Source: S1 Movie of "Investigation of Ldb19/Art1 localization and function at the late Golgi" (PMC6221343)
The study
The authors tag Ldb19, a protein known for its role in endocytosis of the methionine permease Mup1, at its own gene in budding yeast (Saccharomyces cerevisiae, BY4743 background). They ask where in the cell it is found and whether it acts anywhere besides the plasma membrane.

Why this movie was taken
To follow Ldb19 over time next to a marker of the trans-Golgi network (TGN). A single living cell expresses Apl4-mCh (Apl4 is the gamma subunit of the clathrin adaptor AP-1, a marker of a late stage of TGN maturation) and Ldb19-GFP. No drug treatment is mentioned. Three panels: left, Apl4-mCh in grey; middle, Ldb19-GFP in grey; right, colour merge (presumably mCh red and GFP green; the caption does not say). 91 frames, played at 7 frames per second; the real interval between frames and the scale are not given. Fluorescence microscopy, 100x oil objective.

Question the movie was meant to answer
How does the Ldb19-GFP signal behave over time, and how does it relate in place and timing to the Apl4-mCh signal?

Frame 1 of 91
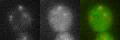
Budding yeast does not stack its Golgi: each cisterna is a separate compartment that matures in the cytoplasm, so late TGN elements appear as scattered, mobile puncta. As a cisterna matures, the AP-1 adaptor, with Apl4 as its gamma subunit, joins it late, helps package cargo into clathrin-coated carriers, and leaves as the compartment breaks up; in other work AP-1 appeared while the TGN marker Sec7 was already declining (PMC6703704). Ldb19/Art1 is a soluble arrestin-like adaptor that brings the ubiquitin ligase Rsp5 to permeases such as Mup1, marking them for endocytosis. The movie tests whether Ldb19 also visits the TGN and, if so, when relative to AP-1.

At the start, most Ldb19 is diffuse in the cytosol, as expected for an adaptor recruited only transiently, while a small share is concentrated at two spots. One, at the pole facing away from the adjoining cell or bud, coincides with the brightest Apl4 punctum, so Ldb19 is probably on an AP-1-bearing TGN element there. The other lies deeper and coincides with a fainter Apl4 patch, so it could be a cisterna holding less AP-1. An Apl4 punctum at the cell's flank has no distinct Ldb19 spot, so the two proteins are not always together. A single frame cannot give their order, and the polar spot's closeness to the surface leaves a plasma-membrane site possible.

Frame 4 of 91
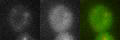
The polar TGN element loses both proteins within two frames. Apl4 is still bright there in frame 2, while its Ldb19 spot is already weaker and broader, and by frame 3 neither stands out. This shared disappearance supports the two being on one structure and makes an unrelated plasma-membrane site less likely. Either AP-1 and Ldb19 came off as the cisterna was used up in making carriers, or the whole element drifted out of focus; an abrupt joint loss cannot separate these.

At the deeper site, AP-1 stays while Ldb19 comes and goes. Apl4 holds about the same level through frames 1–4, as a small punctum in frame 3 and a broader patch in frame 4, whereas Ldb19 is a distinct spot only in frames 1–2 and is close to the cytosolic signal afterwards. Ldb19 may therefore have left this element before AP-1, but one dim, moving spot is thin evidence. In the adjoining cell or bud, the Apl4 punctum persists, with Ldb19 visibly concentrated on it in frame 3.

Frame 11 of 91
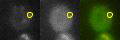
A new TGN element carrying both proteins becomes visible at the cell's flank. After several frames in which Ldb19 is almost entirely cytosolic, a small Ldb19 spot stands out there in frame 9 on a faint Apl4 punctum, and both are clearer in frame 10. This suggests Ldb19 is being drawn from the cytosol onto a membrane that is also gaining AP-1, though a cisterna moving into focus would look similar. Neither protein clearly leads. By frame 11 the authors have circled this site, and the mark hides too much to judge its brightness.

Deeper in the cell, Apl4 forms brief puncta in frames 7 and 10 with at most weak Ldb19 enrichment, so AP-1 compartments seem to differ in how much Ldb19 they hold.

In the adjoining cell or bud, the Apl4 signal resolves into two neighbouring puncta by frame 9, within a region still rich in Ldb19. These could be two cisternae separating or a second one arriving.

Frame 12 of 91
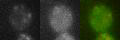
The flank TGN element still carries AP-1. With the mark gone, its Apl4 punctum is the brightest in this cell, in the same place as in frame 10, so the compartment has lasted several frames and did not just flicker through focus. Ldb19 is at most slightly enriched there. The merge shows a small overlapping spot, but image compression left by the circle makes the Ldb19 signal patchy around it, so I would not yet say that Ldb19 has started to leave before AP-1.

Fainter Apl4 puncta are visible elsewhere, including near the pole and deeper inside the flank. Ldb19 is weakly raised close to the polar one, which may be another cisterna beginning to recruit both proteins, though one dim frame cannot show that. Most Ldb19 remains cytosolic.

In the adjoining cell or bud, Apl4 still marks at least two puncta, and Ldb19 is concentrated mainly near one of them. Neighbouring AP-1 compartments therefore seem to hold different amounts of Ldb19, perhaps because they are at different stages of maturation.

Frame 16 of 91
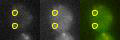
The flank TGN element briefly gathers more AP-1 without a matching change in Ldb19. In frame 13 a small Ldb19 spot sits on the Apl4 punctum, so its weakness in frame 12 was not yet departure. In frame 14 Apl4 is at its most compact and bright while Ldb19 is no stronger, and in frame 15 Apl4 is again broader and dimmer. Ldb19 stays so close to the cytosolic level through these frames that I cannot say whether it is leaving or only fluctuating; what the frames do show is that AP-1 can brighten on an element that holds little Ldb19.

Two sites on the opposite flank, circled in frame 16, may be starting to recruit both proteins. At the one nearer the pole, a weak Ldb19 spot appears in frame 14 and Apl4 becomes clearer in frame 15; at the other, both proteins are only faint beforehand. The marks hide their frame 16 levels, and also make Apl4's apparent loss at the first flank unreliable.

In the adjoining cell or bud, Ldb19 stays concentrated beside, not on, the brightest Apl4 in frames 14–16, suggesting compartments of different ages.

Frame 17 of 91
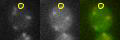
Several TGN elements in this cell now carry Ldb19 and AP-1 together. With the marks gone, the element nearer the pole shows a compact Ldb19 spot on faint, spread-out Apl4, as if Ldb19 is already concentrated while AP-1 is still low. Its neighbour on the same flank has a small Apl4 punctum with broader Ldb19 enrichment largely over it. Both would fit Ldb19 being recruited early, though one frame cannot give their order.

On the opposite flank, Apl4 is bright, so its apparent loss in frame 16 was probably caused by the mark, and Ldb19 forms a clearer spot on it than at any time since frame 9. If this is still the same compartment, Ldb19 has built up on a membrane that already carried AP-1, which does not fit a simple Ldb19-first order; a younger cisterna arriving there is the alternative.

In the adjoining cell or bud, Apl4 has strengthened where Ldb19 was already concentrated, consistent with Ldb19 preceding AP-1's peak. A new mark hides the polar site.

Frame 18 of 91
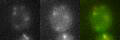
In the adjoining cell or bud, Ldb19 gathers into a compact spot, the brightest so far, at one end of an elongated Apl4 structure. The two Apl4 puncta seen there before now look joined, probably because neighbouring cisternae lie too close to resolve, though a tubule is possible. Ldb19 favours one end, so its recruitment is local. Ldb19 already stood out at that end in frames 13–14, when Apl4 there was weaker, so the new rise adds to an early load and does not by itself mean that AP-1 came first, although a shift into focus could also sharpen it.

In the main cell, the spread-out Apl4 near the pole resolves into two puncta. Ldb19 sits on the deeper one but not clearly on its neighbour, so adjacent AP-1 compartments again differ. AP-1 may be building where Ldb19 was already present, but the frame 17 mark blurred this area.

At the opposite flank, both proteins become dimmer and broader, so this looks like joint loss or defocus, with no clear order. The formerly marked polar site has only faint Apl4 and no reliable Ldb19 spot.

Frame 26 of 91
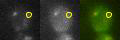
A TGN element on the flank opposite the polar-side one releases Ldb19 just as its AP-1 peaks. Both proteins sharpen there in frame 19; in frame 20 Apl4 becomes far brighter and compact, while the Ldb19 spot is gone, leaving only a vague smear. The element on the other flank keeps its Ldb19 in the same frame, so defocus or bleaching of the whole cell does not explain the loss. Elongated Apl4 nearer the adjoining cell then lasts through frame 23 with little Ldb19, perhaps what remains of this element.

On the flank near the pole, a second element builds up AP-1 while already carrying Ldb19: Ldb19 has marked it since frame 17, and Apl4 concentrates into a compact punctum, strongest in frames 22–23. Ldb19 is still distinct in frames 25–26 after Apl4 has dimmed somewhat, so the overlap can be long. Nearer the pole on the opposite side, a Ldb19 spot emerges in frame 23 and is clearer in frame 25 over only faint Apl4, a good candidate for early Ldb19 recruitment; the circle now hides it.

In the adjoining cell or bud, Ldb19 was strongest in frame 18 and Apl4 peaks in frames 20–21; Ldb19 blurs by frame 25 while a small Apl4 punctum persists.

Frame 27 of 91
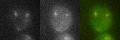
AP-1 has now gathered on the TGN element that Ldb19 marked first. At the formerly circled site near the pole, Apl4 forms a clear punctum where it was only faint in frame 25, and a smaller Ldb19 spot still coincides with it. This supports the frame 26 reading that Ldb19 is recruited before AP-1 builds up, with the two then overlapping on one membrane. The circle hid the rise itself, and a small focus shift could have helped, since the opposite element also looks crisper.

On that opposite flank, Ldb19 remains compact and bright on Apl4 that is now drawn out, so Ldb19 has not yet begun to leave this element. The elongation may be a tubule forming or a second cisterna beside it. A faint Apl4 patch deeper than the newer punctum has no distinct Ldb19.

In the adjoining cell or bud, Ldb19 is strongly concentrated again along a broad Apl4 structure, so its earlier blurring was not lasting release.

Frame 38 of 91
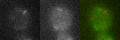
The TGN element near the pole now goes through the sequence proposed earlier: Ldb19 first, then both proteins, then AP-1 alone. Ldb19 already marked this site when Apl4 was faint, and the two overlap through frame 34, with Apl4 most compact and bright around frame 33. By frame 36 Ldb19 has nearly merged into the cytosolic level and Apl4 has dimmed, but in frame 38 Apl4 is sharp again, now elongated, without a Ldb19 spot. Defocus alone would not restore only one protein, so Ldb19 probably releases first while AP-1 keeps making carriers. This repeats the order of loss seen in frames 19–20, now after a long overlap.

The opposite element resolves into two patches, each with Ldb19 and Apl4, in frame 29, and both are gone by frame 31. It may have fragmented or left focus; no order is visible.

In frame 38 Ldb19 forms a streak at the pole and a patch on the flank toward the adjoining cell, where weaker Ldb19 has come and gone since frame 17; there is little Apl4 at either. These could be younger cisternae or, so near the surface, plasma-membrane sites.

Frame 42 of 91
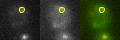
A polar TGN element concentrates Ldb19 while AP-1 on it is still low. The frame 38 streak gathers into a compact spot that brightens through frame 41, and Apl4 goes from two faint puncta in frame 40 to one faint punctum under that spot. This coincidence makes my plasma-membrane alternative for the streak less likely, and the order again suggests that Ldb19 is recruited before AP-1 peaks. The circle now hides whether AP-1 rises.

The older, AP-1-only element loses its sharp Apl4 by frame 39. The Apl4 of frame 40 farther from the Ldb19 spot may be its last remnant, gone by frame 41, although the old element could also have drifted toward the new one.

On the flank toward the adjoining cell, Ldb19 persists as a patch with faint Apl4 nearby, so it too may be an early cisterna.

In the adjoining cell or bud, a structure carrying both proteins, already visible at the edge of the view in frame 41, lies fully in view and compact in frame 42. It has probably moved closer; a focus shift could have sharpened it as well.

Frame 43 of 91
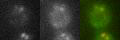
The polar TGN element now carries a modest amount of AP-1 along with Ldb19. With the mark gone, Apl4 forms a punctum under the compact Ldb19 spot, with a faint tail toward the cell interior, and looks somewhat stronger than in frame 41. This fits Ldb19 being recruited first and AP-1 building up on the same membrane, but the circle hid the rise. The whole cell is also crisper than in frame 42, so refocusing may account for part of it. Beside this element, a weaker Ldb19 patch lies near faint Apl4, possibly another early cisterna.

On the flank toward the adjoining cell, Ldb19 is only a small, weak streak with no clear Apl4, so that site has not yet progressed as an early cisterna would.

In the adjoining cell or bud, the single compact structure now appears as two neighbouring Apl4 puncta, each with Ldb19. Separation of one element, a second arriving, or better focus could each explain this.

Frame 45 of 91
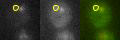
The polar TGN element gains more AP-1 while keeping its Ldb19. In frame 44 its Apl4 punctum is broader and brighter than in frame 43, and the Ldb19 spot on it also strengthens. The adjoining cell's puncta do not sharpen at the same time, so refocusing of the whole field is a less likely cause than in frame 43, although this element could have moved in depth by itself. AP-1 therefore seems to build up on a membrane that Ldb19 already occupied, with no sign yet of Ldb19 leaving.

Beside it, the weak Ldb19 patch has a faint Apl4 punctum of its own in frame 44, consistent with a second, probably younger cisterna; the circle now covers that site. In frame 45 both proteins dim at the polar element and blur in the adjoining cell, which points to defocus rather than release.

On the flank toward the adjoining cell, the Ldb19 streak is gone by frame 44 without distinct Apl4 having appeared, so I can no longer support calling it an early cisterna.

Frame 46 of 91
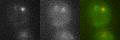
The polar TGN element now carries AP-1 in a compact, bright punctum, with Ldb19 still concentrated on it. The recovery of both proteins supports my reading that their frame 45 dimming was not release; the circle's compression may also have contributed. Apl4 now stands out much more strongly than Ldb19, whereas in frames 41–43 Ldb19 was the clearer of the two. This shift fits AP-1 building up on a membrane that Ldb19 occupied first. The adjoining cell stays blurred, so whole-field refocusing is an unlikely cause, but the element could have moved into focus by itself.

The neighbouring site, now unmarked, has a distinct Ldb19 spot over only faint Apl4. It is probably a younger cisterna that has recruited Ldb19 but little AP-1 so far, so the two neighbours would represent successive stages. If so, Apl4 should next rise there, and Ldb19 should fade from the brighter element before AP-1 does.

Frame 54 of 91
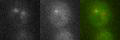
Both predictions from frame 46 are borne out: the two neighbouring TGN elements move through successive stages, one behind the other. On the younger one, Ldb19 is already distinct while Apl4 stays faint through frame 49; Apl4 then rises from frame 50 into a clear punctum by frames 53–54, with Ldb19 still concentrated on it. AP-1 therefore builds up on a membrane Ldb19 already occupies.

The older element carries both proteins brightly through frame 49 as it shifts toward the flank. Its Apl4 then dims and bends into an arc by frame 51, while Ldb19 weakens to a diffuse band. By frame 53 Ldb19 has no spot there, yet broad Apl4 remains and is clearer in frame 54. Ldb19 has probably released first, as AP-1 continues making carriers from a fragmenting cisterna. Because the neighbour keeps its Ldb19, whole-field defocus or bleaching cannot explain the loss, although the element's movement leaves its identity after frame 51 less certain.

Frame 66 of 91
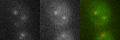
The formerly younger TGN element now follows its older neighbour, losing Ldb19 ahead of AP-1. The older one sheds its remaining Apl4 by frame 56, the expected end of an AP-1 stage. On the younger, Apl4 peaks around frame 58 with Ldb19 still concentrated; by frame 60 Ldb19 has almost merged into the cytosolic level while Apl4 persists, dimmer. Some defocus is likely, since Ldb19 also softens in the adjoining cell.

That release is not the end there: Ldb19 is a spot again in frame 63, weaker in frame 65 and bright in frame 66, on Apl4 that never disappeared. Because this Apl4 is drawn out and looks double in frame 64, a younger cisterna has probably arrived, although re-recruitment to the same membrane is possible.

On the opposite flank, Ldb19 comes first. It forms a compact spot in frame 63 over Apl4 that is still faint and diffuse; Apl4 brightens only for frame 64 and is spread out again in frames 65–66, while Ldb19 stays. This looks like an early cisterna with little AP-1.

In the adjoining cell, Ldb19 forms a spot by frame 58 with little Apl4, which then builds to bright puncta by frame 66, again supporting Ldb19 first.

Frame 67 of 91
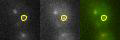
The TGN element where Ldb19 had reappeared does not visibly change in one frame: it still holds Ldb19 in a distinct, bright spot, and its Apl4 remains at about the same level, slightly drawn out. AP-1 and Ldb19 are therefore still together on it, with no sign of either being released. It cannot yet be said whether this is a younger cisterna or the old one re-recruiting Ldb19.

On the opposite flank, a mark now hides the element that in frame 66 had compact Ldb19 over faint, spread-out Apl4. That is how earlier elements looked before AP-1 built up. If this is an early cisterna, Apl4 should concentrate there next.

In the adjoining cell, the two Apl4 puncta appear as one at about the same brightness, with weak Ldb19 still on it, probably through blur or because the puncta moved closer together.

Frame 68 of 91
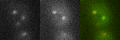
The TGN element on the opposite flank is strongly loaded with Ldb19 but still holds only modest AP-1. With the mark gone, Ldb19 forms one of the two brightest spots in the cell, and Apl4 forms a small punctum in the same place, whereas in frame 66 it was faint and spread out. This fits the prediction that AP-1 would concentrate on a membrane Ldb19 already occupies. However, the mark hid the rise, and the whole cell is crisper than in frame 67, so refocusing may contribute.

The other element keeps compact signal from both proteins, Apl4 being somewhat brighter than in frame 67, so it has released neither. The two elements now differ in AP-1 relative to Ldb19, as expected if the opposite-flank one is at an earlier stage.

Deeper in the cell, a faint Apl4 punctum lacks distinct Ldb19, perhaps a late cisterna. In the adjoining cell, Apl4 is drawn out, with only a weak Ldb19 spot on it.

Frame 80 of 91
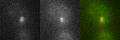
The two TGN elements in this cell move through opposite halves of the sequence at the same time. On the opposite-flank element, Ldb19 keeps accumulating and is nearly twice as strong in frame 79 as in frame 68. Apl4, modest in frame 68 and diffuse in frame 70, concentrates from frames 71–72 and is strongest in frame 80, when Ldb19 has just begun to fall. AP-1 therefore rises later than Ldb19 on a membrane it already occupies, bearing out the frame 67 prediction, although their peaks are only about a frame apart; refocusing alone is now a poor explanation.

On the other element, Ldb19 fluctuates but is still a bright spot in frame 75, then drops abruptly in frame 76 and is barely above the cytosolic level by frame 77. Apl4 is undiminished in frame 76, persists dimmer through frame 79 and is almost gone by frame 80. Ldb19 therefore leaves first, probably as AP-1 finishes packaging carriers. Because the neighbour keeps its Ldb19, bleaching or whole-field defocus cannot account for this loss. A complete second round there favours a younger cisterna over re-recruitment, without proving it.

The deeper Apl4 punctum fades without gaining distinct Ldb19, consistent with a late cisterna. The adjoining cell is too blurred to order.

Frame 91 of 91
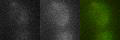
The last prominent TGN element breaks down, and Ldb19 declines on it sooner than AP-1, though without fully leaving first. The compact Apl4 punctum spreads into a lobed, then drawn-out shape in frames 81–84, probably as the cisterna tubulates or fragments, though a second cisterna beside it could look similar. In frames 83–84 Ldb19 is down to about half of its peak while Apl4 still holds about 70%. Both are reduced in frame 85, but Apl4 is compact and bright again in frame 86 with Ldb19 still low. Some Ldb19 remains on the punctum through frame 87; both are faint by frame 89 and not distinct in frame 91. This is a blurred version of the earlier order of loss, ending in joint release or movement out of focus, and the general haze favours some defocus.

Ldb19 is again mostly cytosolic, with only faint Apl4 near the pole. Over the whole movie, Ldb19 arriving before AP-1 peaks, overlapping with it and usually falling before it is the best-supported pattern. What Ldb19 does there is not shown; Rsp5-dependent cargo sorting is possible, since the related adaptor Rod1 is recruited to the TGN and needed for sorting of the permease Jen1 (PMC4244573).

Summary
Budding-yeast Golgi cisternae mature as separate, mobile compartments, and AP-1 (reported by Apl4) joins them late to package cargo into carriers (PMC6703704). Ldb19 stays mostly cytosolic throughout, with a small share repeatedly gathering on one or a few AP-1-bearing TGN elements and then dispersing. Early elements are hard to order: a polar one loses both proteins by frame 3, and a flank element gains both in frames 9–10. Later ones are clearer. The Ldb19 spot vanishes in frame 20 from an element whose Apl4 is then at its brightest. A polar element concentrates Ldb19 while AP-1 is low (frames 38–41), then gains AP-1 (43–46). Its neighbour repeats this in frames 46–54, as the older element loses its Ldb19 spot but keeps broad Apl4. The neighbour loses Ldb19 around frame 60, and Ldb19 is back at that site from frame 63. In frames 68–80 one element gains Ldb19 and then AP-1, while another abruptly loses Ldb19 at frame 76 and AP-1 by frame 80. The last element fades in frames 82–91, Ldb19 falling sooner. The real time interval is not given.

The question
The movie answers the question in large part. Ldb19 appears at the TGN clearly and repeatedly: its spots are transient and many coincide with Apl4 (frames 1, 17, 46, 54, 68). In timing, Ldb19 usually becomes distinct before Apl4 peaks, and the two then overlap (frames 46–54 and 61–80 show this best). Ldb19 usually fades first (19–20, 34–38, 51–54, 58–60, 75–79), less cleanly in 82–88. Ldb19 is therefore probably recruited before or early in the AP-1 stage and released before AP-1 leaves. The flank element of frames 9–19 is an exception, gaining Ldb19 when it already carried AP-1. Focus drift, a fall of about a third in the cell's diffuse Ldb19 signal, marks covering key frames, uncertain identity of moving elements and few events in one cell limit this. Cargo sorting by Ldb19 is not tested.

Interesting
1. Ldb19 reappears where it had just faded (frames 60–66). A younger cisterna may have arrived, or one membrane may recruit Ldb19 twice. I favour a new cisterna, with moderate confidence. Fast 3D imaging with an earlier marker such as Sec7 would distinguish them.

2. Some AP-1 structures hold little Ldb19 (elongated Apl4 in frames 21–23, seen just after an element lost its Ldb19; the deeper punctum from frame 68). They could be late cisternae, or Ldb19 loading could depend on cargo. Confidence is low to moderate. Aligning many 3D traces, with and without Mup1 or added methionine, would test this.

3. A weak Ldb19 patch recurs on the flank toward the adjoining cell: with faint Apl4 in frames 17–28, then clearer with little Apl4 in frames 37–43, gone by frame 44. It could be a plasma-membrane site, an endosome or one or more cisternae that gained little AP-1. Confidence is low. Co-imaging with endocytic-coat (Sla1), endosomal (Vps8) and early TGN markers would identify it.

